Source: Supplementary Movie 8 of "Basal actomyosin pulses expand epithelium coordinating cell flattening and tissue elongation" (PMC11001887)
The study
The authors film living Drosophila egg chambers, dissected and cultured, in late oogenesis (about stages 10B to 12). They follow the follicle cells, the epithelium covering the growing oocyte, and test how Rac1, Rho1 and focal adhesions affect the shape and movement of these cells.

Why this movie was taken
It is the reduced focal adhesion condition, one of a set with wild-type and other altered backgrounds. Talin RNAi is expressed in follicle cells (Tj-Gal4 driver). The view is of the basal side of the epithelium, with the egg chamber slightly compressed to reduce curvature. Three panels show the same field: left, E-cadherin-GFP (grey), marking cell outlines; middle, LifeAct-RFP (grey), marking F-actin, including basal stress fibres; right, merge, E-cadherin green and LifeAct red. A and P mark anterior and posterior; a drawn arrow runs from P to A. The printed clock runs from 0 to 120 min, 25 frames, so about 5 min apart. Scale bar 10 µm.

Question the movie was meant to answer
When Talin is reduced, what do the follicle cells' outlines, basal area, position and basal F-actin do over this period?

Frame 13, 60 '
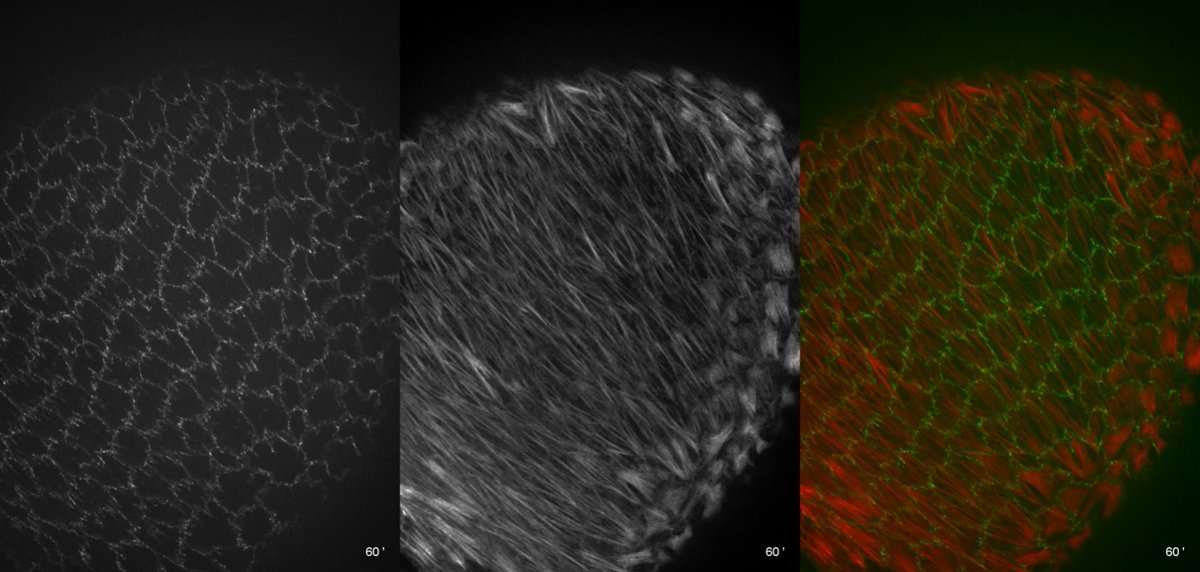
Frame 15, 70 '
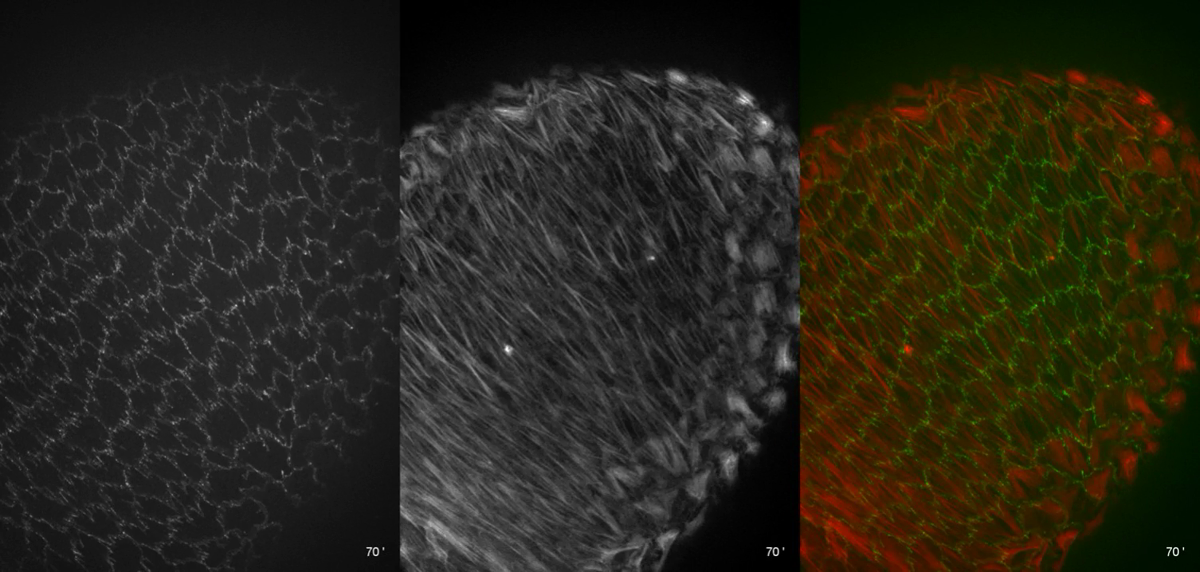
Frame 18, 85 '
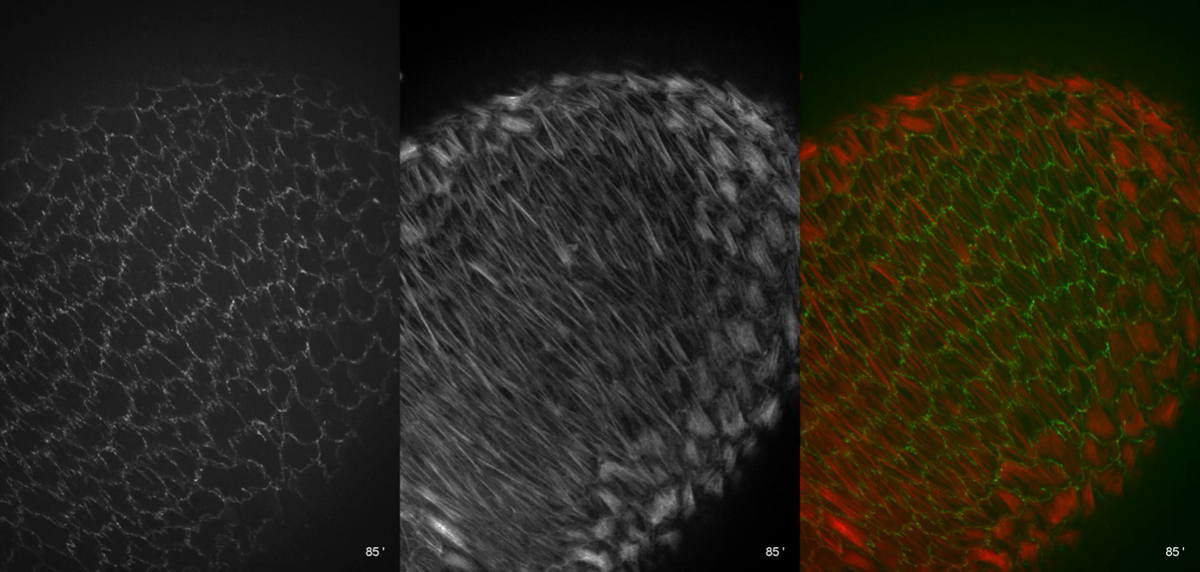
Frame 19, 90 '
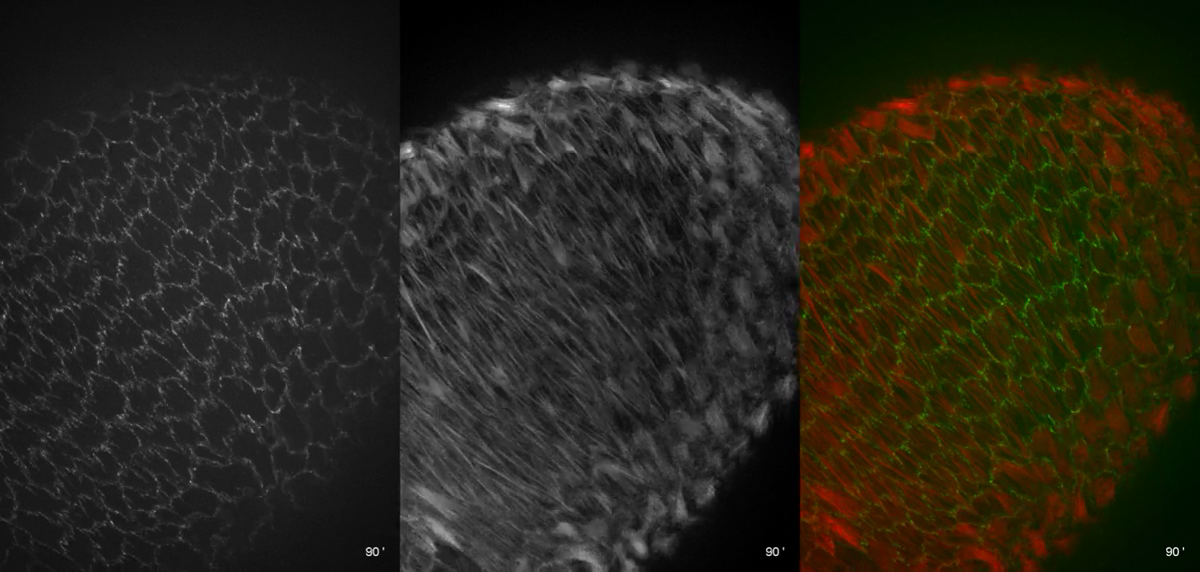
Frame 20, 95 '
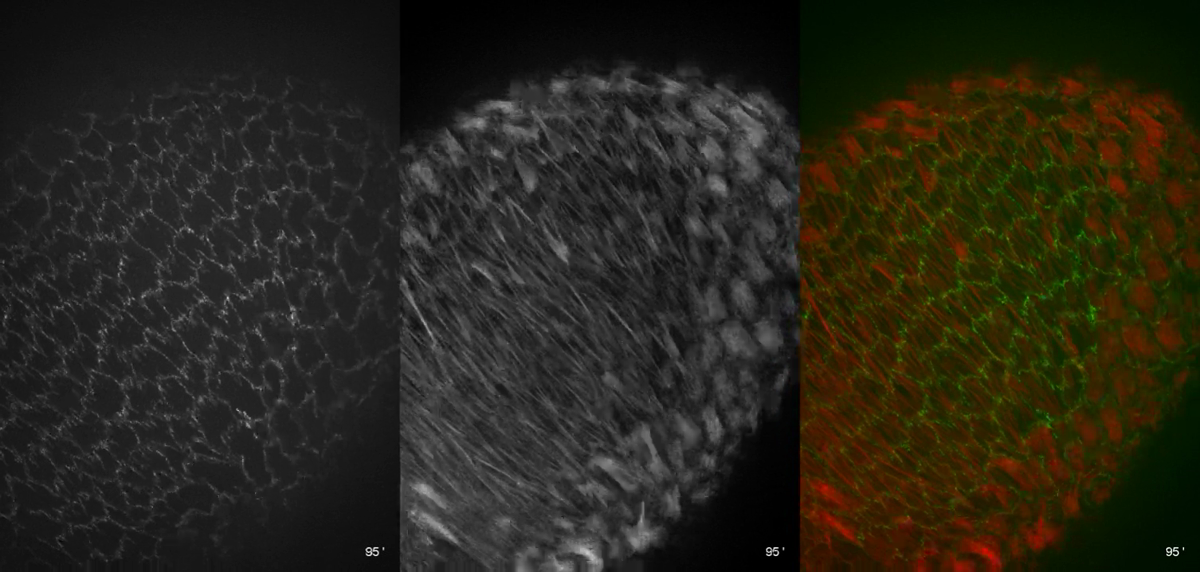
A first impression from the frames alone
Contracted rim cells stall near 100 µm² for about 50 min without spreading. By the earlier tracking, rim cells reach about 100 µm² by 70 min and stay there to 120 min, while interior cells continue to shrink. In the wild-type movie as described in the notes, posterior cells lose stress fibres and spread. A stall after normal-looking contraction suggests that reduced Talin spares contraction but delays or blocks stress-fibre disassembly or adhesion-dependent spreading. A younger starting stage is the main alternative, since these cells start larger.

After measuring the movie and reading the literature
Talin-depleted rim cells contract but rarely spread
In one fly egg chamber with less of the adhesion protein Talin, cells near the edge shrink to about 110 square micrometres and only 2 of 14 grow clearly in the next 50 minutes, against 13 of 20 in a normal chamber; the paper already reports this failure to spread.

The test that would settle cause, Talin-depleted clones beside normal cells or stage-matched longer films, cannot be run: there is one Talin RNAi movie. What follows describes one chamber.

Follicle cells around the growing oocyte normally ruffle, then spread towards the anterior and enlarge their basal surface. The first reader saw Talin-depleted rim cells contract to about 100 µm² and stay there.

The population plateau is real. Tracked rim cells have a median of 115 µm² at 70 min and 112 at 120 (n 14-15), stable to the choice of starting frame. Only 2 of 14 grew more than 1.3-fold, against 13 of 20 in wild type and 16 of 26 with Paxillin overexpression. An untracked count agrees: rim cells above 150 µm² go from 1/46 to 4/39 in Talin RNAi and from 17/83 to 30/49 in wild type. These are cells from single chambers, not replicates.

Several measurements go against the first reading. Four of 14 cells kept shrinking below 0.7-fold, so individual cells do not all stall. All 7 cells trackable from early frames contracted, but only 8 of 18 wild-type cells did, so "normal-looking contraction" is not shown. Stress-fibre loss is not visibly blocked: rim fibres are compact patches by 60-80 min, while later texture is unreadable because of blur. The divergence between outer and inner rim cells looked interesting, but wild type has the same trend. My Rho1DN measurement does not match the published small areas, a warning about the method.

The best explanation, at about 70%, is that weak adhesion prevents most rim cells from entering adhesion-dependent spreading. A younger start, about 25%, cannot be excluded from this film; Paxillin-overexpressing cells that start at similar sizes and do spread and the paper's phase-scored Talin cells make it less likely. Cause and mechanism are inferred, not seen.

The finding is ordinary in the good sense: the source already states it. Reduced focal adhesions decreased spreading speed and inhibited basal area expansion; areas are about 140 against 300 µm², and one outlined Talin cell barely enlarges in 40 min. Its summary figure says "Normal WAVE & Inhibited spreading", and its Talin RNAi oocyte elongation trace is nearly flat. Earlier, integrin-mutant clones were shown to fail in basal expansion (PMC7263567). Only the area-time trace from one chamber is unprinted, so I score it low.

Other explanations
1. Younger start or slower clock, filming ends before spreading: about 25%. For: interior cells still shrinking at 120 min; 7/7 trackable rim cells shrink first; ruffling takes 0.5-1 h and the phases in Fig. 4a span 200 min. Against: Paxillin rims start at 107-123 µm² and spread within the film; the paper scored Talin cells in spreading phase and still found small areas. This film cannot exclude it.
2. Curvature, compression, focus or segmentation artefact as main cause: about 5%. Outer cells are foreshortened and late frames blurred, but several seeds and an untracked count agree, and the same pipeline detects growth in WT. Against the pipeline: Rho1DN mismatch, implausible single-track ratios in WT and Paxillin.
3. Weaker nurse cell dumping in this chamber: cannot be tested in a basal view. Dumping-deficient chambers strongly lose spreading. May contribute.
4. Outer cells grow at the cost of inner ones: in Talin the ratio tends to rise towards the edge (rho -0.50, p 0.07, n 14), but WT shows the same (rho -0.47, p 0.04, n 20) and Paxillin does not (-0.06, n 26). So not Talin-specific.

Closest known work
Nearest: PMC11001887 (source, opened). Same cells, same condition, same result (spreading inhibited, small area). Left as new: only the minute-by-minute area trace in one chamber.
PMC7263567 (opened, passages): beta-integrin (mys) mutant follicle-cell clones have reduced basal surface; at stage 10B 70% of clones (n = 28) contain cells with a hardly visible basal area, and control neighbours spread over them. Same: loss of integrin adhesion prevents basal expansion, shown clonally. Differs: mys, not Talin; stages 9-10B, before the wave.
PMC9752845 (opened, passages): Parvin/ILK in egg chamber morphogenesis; passages read do not cover spreading.
PMC6918751, PMC5507772: abstract openings only; integrin in the early epithelium and in tissue migration.

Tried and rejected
TV-L1 optical flow gave no output; ILK flow used. LifeAct fine texture and mean intensity rejected as late fibre readouts. Rho1DN tracking does not match the published area and is reported as a mismatch. Extreme WT and Paxillin ratios (0.04-9.5) are probably tracking failures; keeping only ratios 0.3-4 leaves medians of 0.93 Talin (14), 1.63 WT (18), 1.51 Paxillin (19). The wide 12-25 µm untracked band, not restricted to the posterior, shows almost no rise in the WT median (95 at 70, 104 at 120 min), only in its upper quartile (115 to 213); restricted to the right-hand side, WT goes 94 to 213. Outer/inner divergence as a Talin effect: rejected because WT shows it.

